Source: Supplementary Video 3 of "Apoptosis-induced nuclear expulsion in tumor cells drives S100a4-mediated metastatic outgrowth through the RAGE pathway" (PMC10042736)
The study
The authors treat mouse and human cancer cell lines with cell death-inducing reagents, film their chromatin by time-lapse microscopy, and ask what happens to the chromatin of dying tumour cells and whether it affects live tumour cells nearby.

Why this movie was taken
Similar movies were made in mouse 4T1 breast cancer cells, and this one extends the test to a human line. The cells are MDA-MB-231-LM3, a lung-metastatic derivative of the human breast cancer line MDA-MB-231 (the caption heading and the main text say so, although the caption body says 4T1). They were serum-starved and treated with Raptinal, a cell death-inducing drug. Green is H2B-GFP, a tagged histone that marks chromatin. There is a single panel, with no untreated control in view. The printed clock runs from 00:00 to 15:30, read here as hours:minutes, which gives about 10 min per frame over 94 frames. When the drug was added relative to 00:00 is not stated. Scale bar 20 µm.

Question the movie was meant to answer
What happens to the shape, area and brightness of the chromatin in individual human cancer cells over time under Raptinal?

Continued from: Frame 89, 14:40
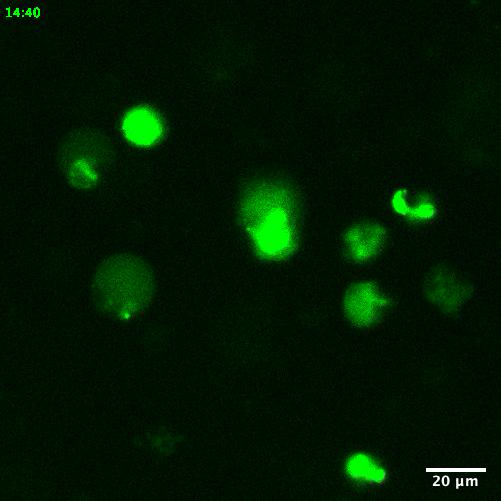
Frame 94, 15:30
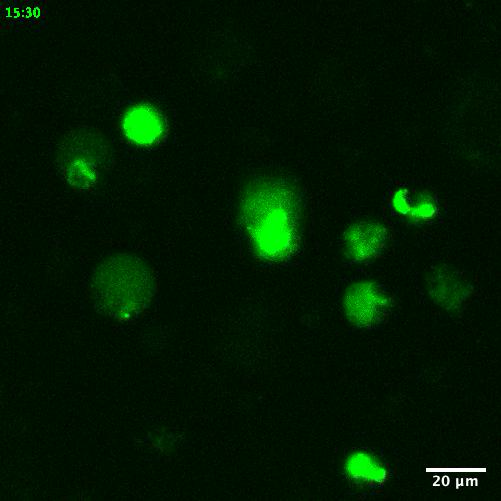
No further cell loses chromatin compaction in these last 50 minutes, so the movie ends with its dying cells halted at different stages. The two ragged remnants stay in place and dim only slightly, so any remaining histone loss is now slow, probably because the leftover chromatin is tangled or anchored. The decondensed oval keeps its pointed projection, and the disc-filling cell stays near 21 µm with its edge speck, as if whatever limits their spread still holds. The largest cell's dome, the U-shaped lobes, the smooth round nucleus and the lobed one near the scale bar remain dense.

Over the whole movie, condensed chromatin in several human cells later expanded in area and lost brightness, usually in a step within one 10-minute interval but hours apart between cells. Loss of membrane integrity is the likely trigger, but no membrane marker tests it. Two cells spread their label and kept nearly all of it; two lost most of it, and the first of these was surrounded at 08:10 by a brief cloud, direct evidence that some histone or chromatin reached the medium. Without an untreated control, this movie cannot assign these changes to Raptinal alone.

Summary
H2B-GFP reports where histone, and normally chromatin, lies and how densely it is packed. In other work, Raptinal activates caspases through mitochondria (PMC6642130); lamin cleavage and nucleases then condense and fragment chromatin. Here the chromatin was already compact at 00:00. Until about 02:30, several nuclei changed outline, showing knobs, lobes and specks, probably through blebbing or contraction of weakened nuclei, though turning explains part of this.

Chromatin label then spread one cell at a time, mostly in steps within 10 min. A horseshoe-shaped nucleus gained a faint round surround at 02:40, which kept growing. In the wedge-shaped nucleus's cell, label filled a disc from 03:00 and the dense core was gone by about 05:30; the disc reached about 21 µm. A two-beaded nucleus burst at 08:10, shedding a brief cloud of label; a compact oval loosened at 11:00, and another nucleus spread at 13:00. Membrane failure with water and ion entry probably relaxed cut chromatin. Histone citrullination by Padi4, linked to nuclear expulsion in apoptotic tumour cells (PMC12317086), may contribute; nothing here reports it. A patchy nucleus loosened gradually, its outline growing from about 13 to 16 µm. At 15:30, three nuclei remained compact and the largest cell kept a dense mass beneath its dim dome.

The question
Partly answered. Four of about ten cells clearly went from compact, bright chromatin to a larger, dimmer and more uniform or ragged signal. The clearest comparison is 01:10 with 15:30: the wedge-shaped nucleus, about 9 µm across, becomes a disc of about 21 µm, a three- to fivefold gain in labelled area depending on where its edge is drawn. The other three gain less area; two instead lose most of their label. The steps at 03:00, 08:10, 11:00 and 13:00 show the change directly. The patchy nucleus changes more slowly; the largest cell and the horseshoe keep dense chromatin beside spread label.

Saturation, turning and focus limit brightness measurements. H2B-GFP cannot separate DNA from freed histone. Release into the medium is convincing in one cell only, and without an untreated control Raptinal's contribution cannot be isolated.

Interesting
1. Loosened chromatin has two outcomes. The disc and the oval keep about 90% or more of their total label, whereas the two ragged patches lose at least 90% and about two-thirds. The first ragged cell sheds a cloud reaching about 25 µm at 08:10, nearly gone 10 min later, so its membrane probably ruptured while one still encloses the first pair. Fairly sure of the split, moderately of the cause. Add a membrane-impermeant DNA dye, a plasma-membrane marker and a separate DNA label, and film every few seconds around rupture.

2. Dense and dim H2B-GFP coexist for hours in the largest cell (04:30–15:30) and the horseshoe cell, whose dim body widens to about 20 µm. In the authors' 4T1 cells under Raptinal, similar domes are thin-edged bodies swelling out beside a granular cell remnant, so the dim part may be freed histone or chromatin in a large blister, and the dense part crosslinked or uncut chromatin. Moderate confidence for the horseshoe, lower for the largest cell, because a similar arrangement was visible there at 00:00. Z-stacks, transmitted light, lamin and DNA labels, and photobleaching recovery would tell bound from mobile histone.

3. The knobbly nucleus at 02:00 is a smooth oval by 06:40, hours before it loosens, and shape changes generally become rarer. Falling ATP may end contraction before chromatin decondenses. Low confidence, as turning contributes. Film an ATP sensor with a myosin reporter, and test a ROCK inhibitor.

